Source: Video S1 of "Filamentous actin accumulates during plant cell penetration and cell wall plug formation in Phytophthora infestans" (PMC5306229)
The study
The authors use live imaging of the actin cytoskeleton in Phytophthora infestans, the oomycete that causes potato late blight, in germ tubes, in appressoria (infection structures) and during plant cell infection.

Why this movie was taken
Hyphae emerging from cysts can form cell wall plugs across the tube. This movie films one hypha at a stage before a plug forms; the plug site and the hyphal tip are both outside the field of view. The strain expresses Lifeact-eGFP (shown in grey), which labels filamentous actin: cables appear as lines and plaques as bright dots. Some unbound signal faintly shows the cytoplasm and nucleus. Single panel; each frame is a maximum intensity projection of a spinning disk confocal Z-stack, one every 30 s, clock 00:00 to 14:30 min. Scale bar 5 µm. No drug treatment is mentioned.

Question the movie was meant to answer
How are the cytoplasm and the actin structures in this part of the hypha organised in the period before a plug forms, and do they change over time?

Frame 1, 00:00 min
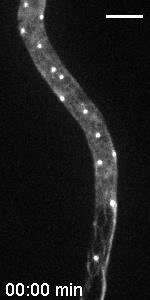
This is a germling hypha of *Phytophthora infestans*, a walled tube about 3 µm wide that grows at its tip and normally lacks regular cross-walls, so cytoplasm and nuclei share one compartment. In germlings of this kind, the living contents generally move forward with the tip while vacuole fills the older tube behind, and a wall plug can then seal off the emptied part. Lifeact-eGFP reports the filamentous actin: cables, which usually serve as transport tracks and support for cytoplasmic strands, and cortical plaques, which earlier work in this species found to be nearly immobile and long-lived, unlike short-lived yeast endocytic patches.

The hypha is already divided into two states with no plug in view. Most of this stretch is packed with cytoplasm, seen as even unbound signal, and carries about a dozen scattered plaques. Some lie at the tube's edge; those apparently mid-tube are probably on the near or far cortex, flattened by the projection. Beyond a fairly sharp boundary, the cytoplasm thins to a peripheral layer and fine strands around dark spaces, probably vacuoles, with one plaque among them and an actin-rich line, likely a cable, along one side. The tip presumably lies beyond the cytoplasm-rich end. The test is whether this boundary advances, and whether plaques travel with the cytoplasm or stay anchored.

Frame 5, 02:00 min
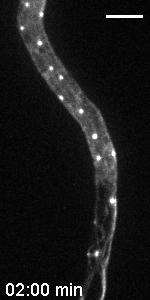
The cytoplasm is withdrawing from this stretch toward the presumed tip. Its boundary has advanced about 3 µm in two minutes, slowly at first and then more steadily. This answers the first part of the test: vacuole is probably expanding behind the cytoplasm as it moves forward, leaving only a thin peripheral layer and fine strands.

The plaques do not travel with it. The bright plaque that sat at the boundary has shifted by only a fraction of a micrometre and now lies within the vacuolated zone, so plaques outlast the loss of surrounding cytoplasm. Other plaques also persist, shifting by no more than about 0.7 µm and mostly tipward, while the tube's outline holds still. They are therefore held much more firmly than the cytoplasm, probably at the cortex, though perhaps not rigidly to the wall.

The actin-rich side line also persists, probably supporting the remaining strands. A small, dim actin spot on the opposite wall of the vacuolated zone persists too. A second small spot has just appeared beside the rearmost plaque; whether it is a new plaque is unclear.

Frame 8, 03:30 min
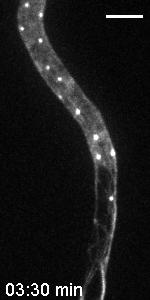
The cytoplasm keeps withdrawing toward the presumed tip. Its boundary has advanced another 2 µm or so in 90 s, about the earlier pace, and now sits just behind the rearmost pair of plaques still embedded in cytoplasm. Behind it, the dark, probably vacuolar space is lengthening, bordered by a thin peripheral layer, while the remaining strands rearrange from frame to frame.

Plaques behind the boundary are not permanent, which qualifies the earlier note: they outlast cytoplasmic withdrawal only for a time. The rearmost plaque and its small companion both vanished within the first 30 s, most likely by disassembly, although a plaque carried out of the imaged depth would look the same. The plaque left behind by the boundary stays in place but has become smaller and dimmer, possibly losing filaments as its supply of actin and regulators thins.

Plaques within the cytoplasm persist, with only small shifts. The side cable also remains, so actin loss here is selective.

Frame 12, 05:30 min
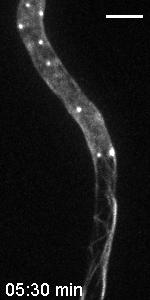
The cytoplasm has nearly paused in its withdrawal while the actin around it reorganises. Its boundary moved less than 1 µm in two minutes and now lies level with the rearmost plaque pair, so retreat is uneven rather than steady.

Plaque loss is not confined to the vacuolated zone, which corrects my suggestion that surrounding cytoplasm preserves them. The dimming plaque behind the boundary vanished within 30 s, together with two well inside the cytoplasm; a third embedded plaque disappeared between 04:30 and 05:00. None visibly drifted away first and neighbours stayed in place, so local disassembly is likelier than transport. At the boundary, one plaque shrank while its partner at the tube's edge brightened, suggesting individual regulation.

Behind the boundary, the side cable has become brighter and thicker, and fine actin-rich strands now cross or run along the vacuolated space. Filaments are probably bundling or being added there, reinforcing the remaining strands; whether actin from lost plaques feeds this cable cannot be told.

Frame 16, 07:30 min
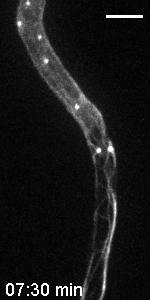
Cytoplasmic withdrawal has resumed after the pause. The boundary lingers near the plaque pair until about 06:30, then the cytoplasm just ahead thins and opens into dark pockets, leaving the pair in strand-filled, probably vacuolar space by 07:30. A darker elongated region also develops within the remaining cytoplasm, perhaps a nucleus or another vacuole; in the related *P. palmivora*, nuclei are elongated inside narrow germ tubes (PMC6775453).

The pair moves only about 0.4-0.8 µm while the boundary moves some 2-3 µm past it. Most plaques shift slightly tipward although the tube's outline stays put, so the cortex itself may be creeping forward. The partner that had been shrinking has brightened again, so its shrinkage was not the start of disassembly. Another embedded plaque dims at 07:00 and is bright again 30 s later. In contrast, an edge plaque deep in the cytoplasm disappears by 06:30 and stays absent, again independently of the boundary.

Actin-rich strands now converge near the pair and extend back to the persistent side cable. Farther back, a strand still reaches from the small dim spot on the opposite wall across to that cable. Actin spots possibly mark where strands attach to the cortex, though overlap in projection could look the same.

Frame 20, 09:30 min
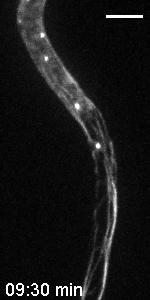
The cytoplasm keeps withdrawing toward the presumed tip, and vacuole probably fills the space it leaves. The pocket just ahead of the plaque pair enlarges through this interval, and the boundary advances roughly 2.5-3 µm to lie just behind the next embedded plaque.

As the cytoplasm thins, several parallel actin strands become visible along the newly emptied stretch and continue into the older side cable. Short lengthwise filaments also show inside the remaining cytoplasm, clearest from about 08:00 to 09:00, so some cables probably form before retreat and are then exposed, though further bundling is possible.

The edge plaque of the pair disappears between 08:00 and 08:30, yet strands still run past its site. This weakens my idea that plaques anchor them, although the surviving partner still sits at the end of a bright peripheral strand. That partner has shifted only about 0.7 µm. Deep in the cytoplasm another edge plaque dims at 09:30 to roughly half its earlier signal but is still visible; plaques here have dimmed briefly before, so this alone does not show disassembly. The plaque nearest the presumed tip drifts out of the field by 09:30, a loss from view rather than a disassembly.

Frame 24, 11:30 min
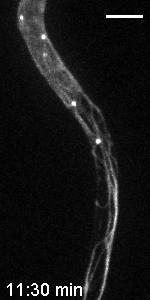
The cytoplasm keeps retreating toward the presumed tip, but its boundary becomes lopsided. Along the wall beside the rearmost embedded plaque, cytoplasm still reaches that plaque, while on the opposite side it withdraws a further 2-3 µm and the vacuolated pocket opens past it. A dim rounded body about 2 µm across, within the cytoplasm, shifts about 1.5-2 µm tipward, more than neighbouring plaques (roughly 0.6 µm or less, not all in the same direction). Its interior is only moderately dimmer than the cytoplasm and much brighter than the vacuolar pockets, so it is perhaps a nucleus, though a small vacuole under and over cytoplasm could look similar in projection. In a related species, nuclei are often dragged passively with the cytoplasm (PMC6775453). Cytoplasmic contents therefore still slide past plaques.

The edge plaque deep in the cytoplasm that had dimmed is bright again at its site by 10:00, so it either rebuilt there or briefly left the imaged depth. Another embedded plaque dims sharply at 11:30; dimming alone does not predict loss.

Farther back, the thin strand opposite the side cable breaks up, leaving a hooked remnant by 11:00, while the strand behind it now bends across to join the cable. The remaining actin is probably consolidating into that bundle by strand merging and local disassembly.

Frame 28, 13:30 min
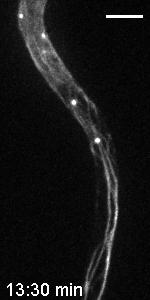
The cytoplasm has now left the rearmost embedded plaque behind. A dark, probably vacuolar pocket opens just ahead of that plaque by 12:00, and cytoplasm then clears along the opposite wall, so the boundary lies about 2.5-3 µm beyond it by 13:30. The plaque stays bright and moves no more than about 0.2 µm, the clearest case yet of the boundary passing an apparently anchored plaque.

Behind the boundary, actin keeps consolidating. The hooked remnant fades by 13:00, and the several strands behind the older plaque resolve into two strong parallel cables. The bent strand farther back closes toward them, probably by zippering. Nearer the boundary, a strand along one wall shortens and breaks, so not every exposed filament joins a bundle. Lengthwise filaments also become clearer inside the remaining cytoplasm by 13:30.

The embedded plaque that dimmed at 11:30 is bright again from 12:00 to 13:00, then dims along with its neighbour. Local turnover is possible, but a focus shift could dim both, so brightness alone is weak evidence for disassembly.

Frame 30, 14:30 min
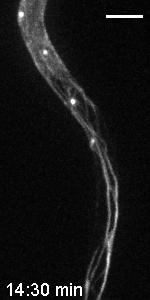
The cytoplasm keeps withdrawing toward the presumed tip, advancing its boundary another 1 µm or so. Vacuolated space, still crossed by a curved strand, opens farther ahead of the plaque most recently left behind, which again holds its position.

The older exposed plaque is gone from its site by 14:00, after about six to seven minutes behind the boundary. A faint actin knot lies about 0.5 µm away in that frame, and by 14:30 a spot dimmer than the lost plaque sits there. The plaque may have disassembled while filaments bunch or a new plaque forms nearby, or a weakened remnant may have shifted with the strands around it. Strands still run past the old site, so they do not depend on a plaque exactly there for anchorage. Inside the cytoplasm, one dimmed plaque rebrightens by 14:00 while its neighbour is missing at 14:30. A single focus shift explains these opposite outcomes poorly, favouring individual turnover, but the neighbour's absence rests on the last frame alone and could be temporary.

Between the two plaque sites, the hazy cytoplasmic layer sharpens into parallel cables joining the stable older ones. No plug is visible; the cytoplasm has retreated unevenly past slowly drifting plaques, leaving a vacuolated tube with a few long actin cables.

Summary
This hypha of *Phytophthora infestans* withdraws its cytoplasm toward the presumed tip, probably as vacuole expands behind it. The boundary advances about 19-20 µm in 14.5 min, but unevenly: steadily until 03:30, nearly pausing until about 06:30-07:00, then resuming and becoming lopsided by 11:30.

The Lifeact-labelled actin forms two populations with different fates. Plaques lag far behind the boundary, which passes several of them, most clearly between 11:30 and 13:30. They are probably held at the cortex. Of thirteen at the start, three bright ones and one dim spot near a former plaque site remain; one drifts out of the field. Three vanish after exposure and about five while still embedded, most likely through local disassembly. Several others only dim for a frame and recover, so a brief dip is not a loss.

Cables persist. The side cable brightens by 05:30, further strands are exposed as cytoplasm thins (07:30-09:30), and these resolve mainly into two long parallel cables by 13:30-14:30. Some strands merge while others break or fade. The cables may support or supply the remaining strands, though no transport along them was seen.

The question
Before a plug forms, this stretch has a cytoplasm-rich part carrying plaques and a vacuolated part crossed by strands and cables, and both change continuously. Comparing 00:00, 03:30, 07:30, 11:30 and 14:30 shows the boundary retreating, plaques declining and long cables becoming dominant. The movie answers this clearly for visible organisation and timing.

It answers only partly for mechanism: vacuole has no marker, and projections cannot separate new bundling from exposure of existing cables, or always separate plaque loss from movement out of the imaged depth. No plug or tip is in view, so the movie cannot show that these changes cause or position a plug.

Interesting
Plaques thin out ahead of the boundary. Two vanish at 04:00 when it is still more than 10 µm away, and one at 06:30 when it is about 20 µm away. The stretch still cytoplasm-rich at 14:30 held about six plaques at 00:00 and now holds two; one left the field, and one of the other losses rests on the last frame alone. Disassembly may precede withdrawal. I am moderately confident; faster volumetric imaging with a second plaque marker would test it, and a hypha whose cytoplasm is not retreating would show the ordinary loss rate.

My interval-by-interval notes understated plaque movement. If identities hold, long-lived plaques drift tipward by about 1-3 µm in total, by different amounts, far less than the boundary. The outline of the cytoplasm-filled tube shows no matching shift, so they may be dragged in a slowly flowing cortex rather than fixed to wall. Confidence is moderate; tracking plaques against wall-bound beads and a membrane marker would test it.

By 14:30 the main cables lie only about 1 µm apart in a tube once filled to about 3 µm. Farther back, a faint layer still marks the opposite margin, about 2.6 µm from the outer cable and essentially where it was at the start. The cables have therefore gathered to one side there, and that older stretch has not visibly narrowed. Nearer the boundary the opposite layer becomes too faint to tell. Confidence is fairly high for the older stretch; wall and membrane dyes would confirm it, and low-dose latrunculin would test whether cables support withdrawal.

